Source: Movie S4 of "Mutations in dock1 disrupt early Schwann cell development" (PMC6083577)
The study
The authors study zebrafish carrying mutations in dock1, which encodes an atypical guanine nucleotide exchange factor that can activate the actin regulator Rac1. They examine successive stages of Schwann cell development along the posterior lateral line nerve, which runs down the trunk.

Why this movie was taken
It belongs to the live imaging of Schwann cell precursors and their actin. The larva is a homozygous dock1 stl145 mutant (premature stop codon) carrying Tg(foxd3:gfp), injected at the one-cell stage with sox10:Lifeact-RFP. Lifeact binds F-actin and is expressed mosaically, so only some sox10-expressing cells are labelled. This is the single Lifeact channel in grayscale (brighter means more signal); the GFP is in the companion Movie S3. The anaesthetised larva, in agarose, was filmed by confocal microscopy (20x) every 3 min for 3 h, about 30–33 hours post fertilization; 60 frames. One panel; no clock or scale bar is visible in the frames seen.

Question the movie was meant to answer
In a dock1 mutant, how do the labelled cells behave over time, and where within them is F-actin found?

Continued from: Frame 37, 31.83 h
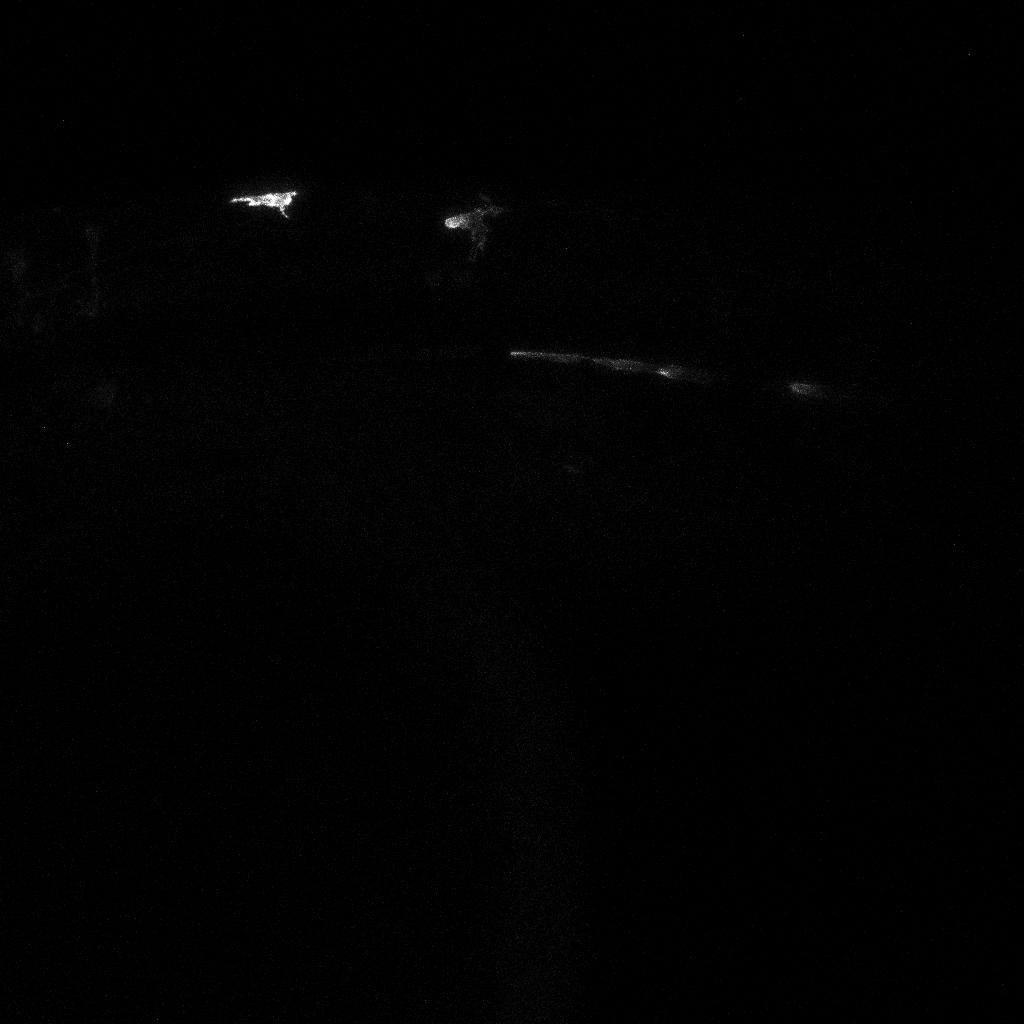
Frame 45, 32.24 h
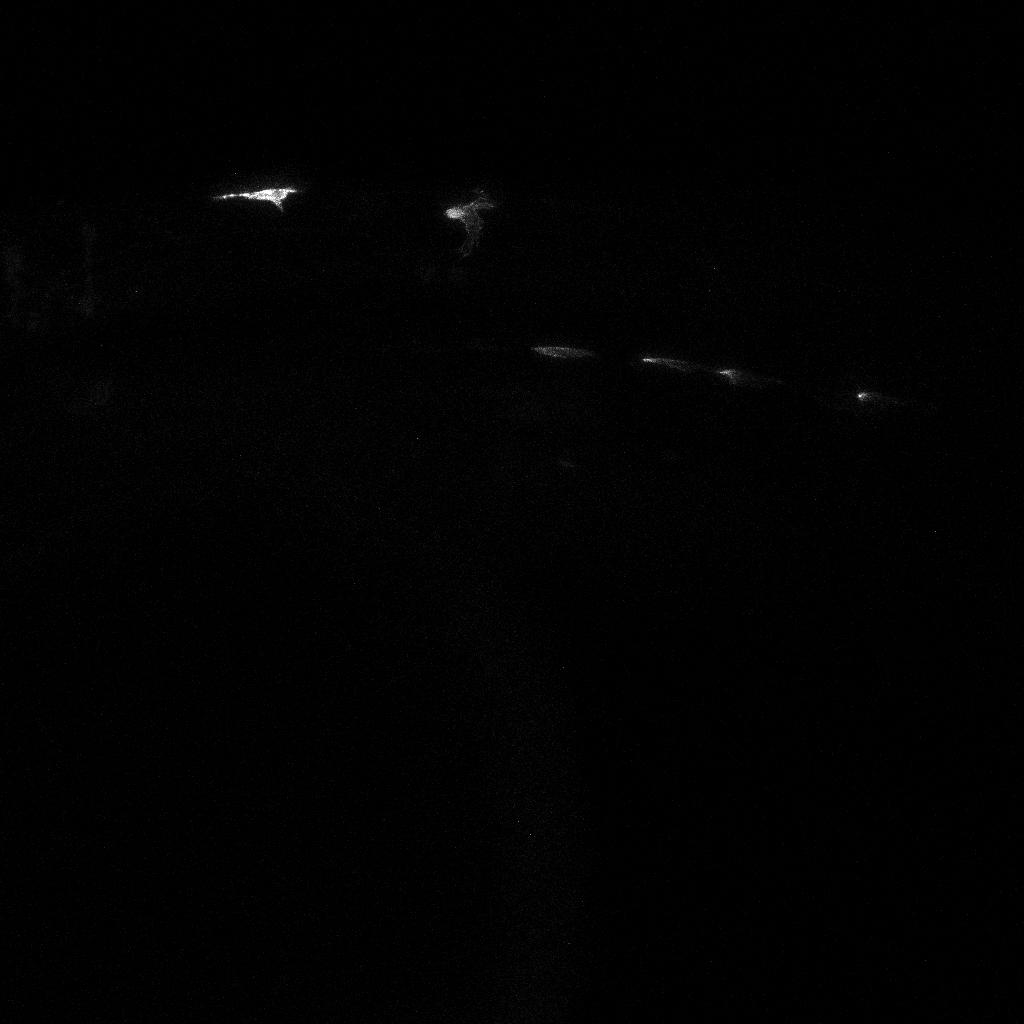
The three leading precursors migrate steadily tailward in this *dock1* mutant, each with F-actin concentrated at its rear, while the follower finally lets go of its tail and falls behind. Fixed spots shift slightly headward, so these advances are real and even slightly understated. The last and third cells' rears move about equally far, the second's about three-quarters as far, and the follower's only about two-fifths as far.

The last cell's rear F-actin alternates between a rounded knot and a sharp point without halting its advance. The third cell's knot first spreads, then re-forms at a pointed rear with the dim body ahead. Myosin-driven contraction coupled to adhesion release could sustain this, though neither is labelled.

The follower's front stalls while its thin tail draws in. Its bright tip then fades, leaving a smooth spindle with F-actin more evenly along its edges, as expected once tension relaxes. The gap ahead of it reopens, so this looser cell-to-cell spacing reflects unequal speeds.

The brightest dorsal cell regrows a headward process.

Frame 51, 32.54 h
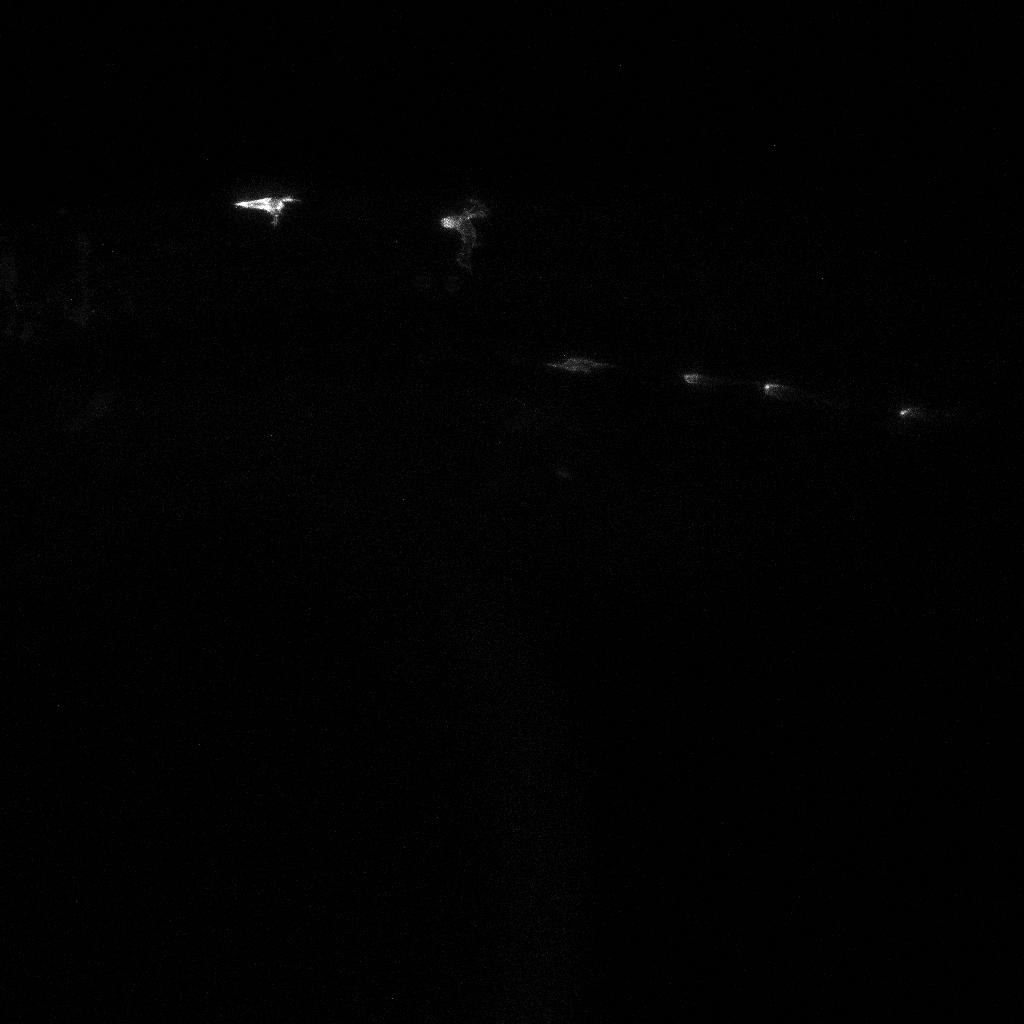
The three leading precursors migrate tailward at nearly matched speeds in this *dock1* mutant, keeping the spacing between their rears, while the follower advances less than half as far and the gap ahead of it widens. A fixed spot shifts slightly headward, so the advances are real.

The second cell changes most. Its long, pointed rear draws up into a compact F-actin cup with a dim process ahead, adopting the dense-rear, dim-front layout of the two cells in front. The third and last cells alternate between cups and tight rear knots without pausing. Rear contraction coupled to adhesion turnover could drive this; myosin and adhesions remain unlabelled.

The follower, with no F-actin concentration at its rear, widens at its middle and tapers into thin processes at both ends. Its slower travel fits weaker polarity, though tension from unseen neighbours could also hold it back.

The brightest dorsal cell withdraws much of its regrown headward process.

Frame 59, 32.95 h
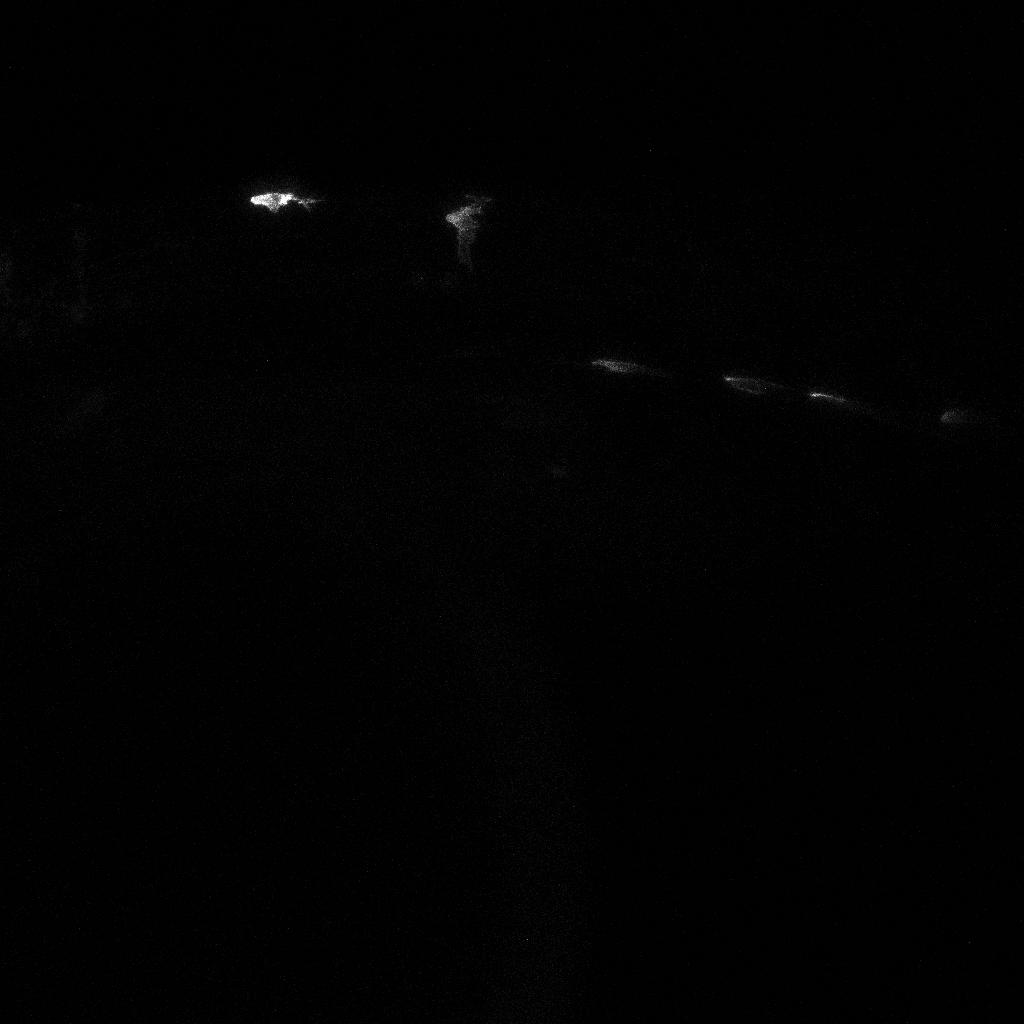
All four precursors now migrate tailward at nearly the same speed in this *dock1* mutant, because the follower has caught up in pace, though the gap ahead remains. A fixed spot shifts slightly headward, so the advances are real. The follower pushes its front out first, then its rear draws up while the front holds, and finally the front extends again. Its broad spindle becomes a narrower body with modest F-actin enrichment at the rear and a dim leading process. Its earlier slowness was therefore temporary, not a fixed defect.

The third cell's rear knot spreads, re-forms and slides into a thin streak. Its rear lags as the second cell closes in, then steps ahead. The second cell's cup stretches into a spindle with an actin-rich rear tip. The last cell's rear point broadens and falls to less than half its brightness while the cell keeps advancing. Its body still lies on the same line behind a dim front, so local actin relaxation is likely, although a small change of focus could contribute.

Migration and rear-biased F-actin thus persist without normal Dock1, probably with other Rac activators sustaining protrusion. The brightest dorsal cell extends a branched tailward process.

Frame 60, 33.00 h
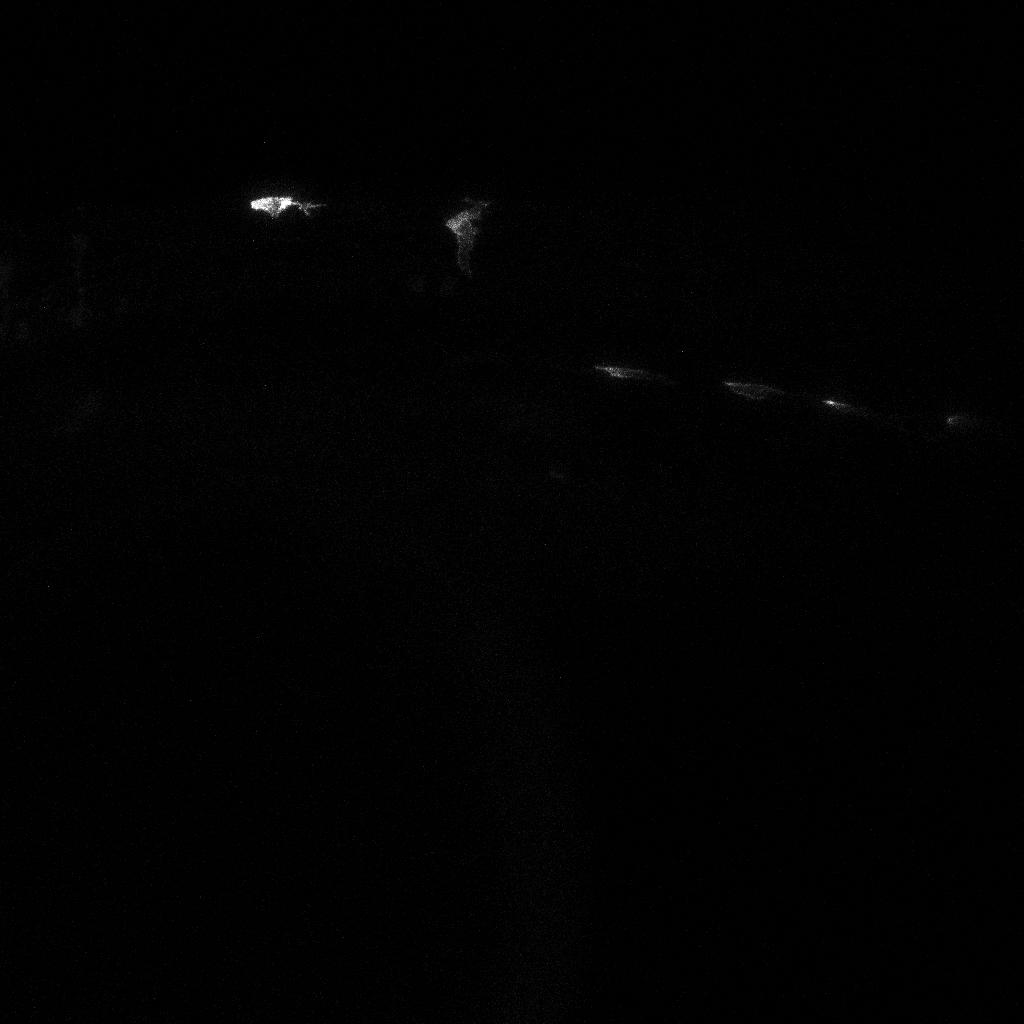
The third precursor makes the quickest step in this *dock1* mutant, pulling up its rear as F-actin condenses. The larva drifts ventrally with almost no movement along the nerve axis, so the tailward gain is real. The cell's long dorsal streak shortens into a bright rear point with the dim body still ahead, reopening the gap behind it. Rear actomyosin contraction with adhesion release would explain this, though neither is labelled.

The second cell holds its rear in place while its bright rear tip weakens and F-actin outlines a longer spindle, consistent with a pause between contractions. The follower and last cell each gain a smaller step. The follower's F-actin gathers toward its rear and dorsal edge. The last cell regains a small rear point, but F-actin there remains far weaker than half an hour earlier, so its gathering has only begun to recover.

Three hours on, these cells still cycle through rear gathering and release and keep migrating, so normal Dock1 is not strictly required for either. Without a wild-type comparison, a subtler defect in speed cannot be excluded.

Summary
Schwann cell precursors move tailward along lateral line axons. In crawling cells generally, branched actin pushes the front forward while contractile actomyosin brings up the rear. In this dock1 mutant, four brightly labelled precursors kept advancing from 30.00 to 33.00 h. A fainter cell behind them also advanced, shortened by about 30.8 h, and from about 31.4 h its signal lay in two dim spindles that both kept moving tailward. Early movement came in steps: the rear drew up as F-actin gathered there, and the actin then spread again. The last cell did this around 30.25–30.31 and 30.56–30.66 h, and most strongly between 30.66 and 31.27 h; later it advanced more steadily. The hindmost of the four (the follower) was held by a thin tail, released it by 31.27 h, lunged forward, then became held and released again by 32.24 h. The second cell pulled away from it by 30.92 h, showing that their crossing outlines were two cells. Cells nearer the tail travelled farther, so the row spread out. None of the four visibly divided or reversed lastingly, though the third cell's actin patch slipped headward for about 18 minutes after 31.27 h. The faint pair could be a division or two overlapping cells.

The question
The movie answers it largely. It clearly shows that these mutant precursors elongate, extend processes, release their tails and migrate tailward (compare 30.00, 31.83 and 33.00 h, when fixed spots have shifted slightly headward). F-actin outlines cell edges and is repeatedly densest at the rear, ahead of which lies a dim leading process (30.66, 31.83 and 33.00 h). A thicker rear does not explain this in the last cell near the end: in the companion GFP movie its cytoplasmic signal stays level well ahead of the F-actin peak. The front is less certain, since Lifeact may under-report thin or highly dynamic actin. In the companion wild-type larva, labelled precursors also move tailward and at times concentrate F-actin at their rears, so neither behaviour is peculiar to the mutant. The mutant cells travel at least as far if both movies share the same zoom. One larva of each genotype cannot exclude a subtle difference. Mosaic labelling, dimming and focus changes limit the sample. Maternal Dock1 or other Rac activators might compensate; Dock7 and Dock8 have been proposed as partly redundant (PMC11921805).

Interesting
1. Rear F-actin tends to be most concentrated at the end of a rear step or just after it, rather than beforehand. It could be a product of rear contraction and shortening as much as a trigger for detachment. The association is loose, differs between cells, and is limited by the three-minute interval. Test it with a myosin reporter and Lifeact normalised to GFP at faster frame rates, then inhibit myosin briefly.

2. The last cell's rear travels roughly twice as far as the follower's, so the row roughly doubles in length, whereas the labelled row in the wild-type larva keeps about the same length. Cells nearer the tail may receive stronger guidance from the axons, or repeated tail attachment may slow the follower. The spreading is clear, but one larva of each kind cannot tie it to dock1. Test it by tracking all precursors alongside labelled axons in several mutants and wild-type siblings, and by ablating single cells.

3. The forked dorsal cell turns from lying along the trunk axis (30.00 h) to extending a broad ventral process (31.83–33.00 h). It may be a pigment precursor starting ventral migration. The reshaping is clear, but its identity is a guess, and its foxd3:GFP is weak beside neighbouring crest cells. Test it with longer filming and pigment-lineage reporters.

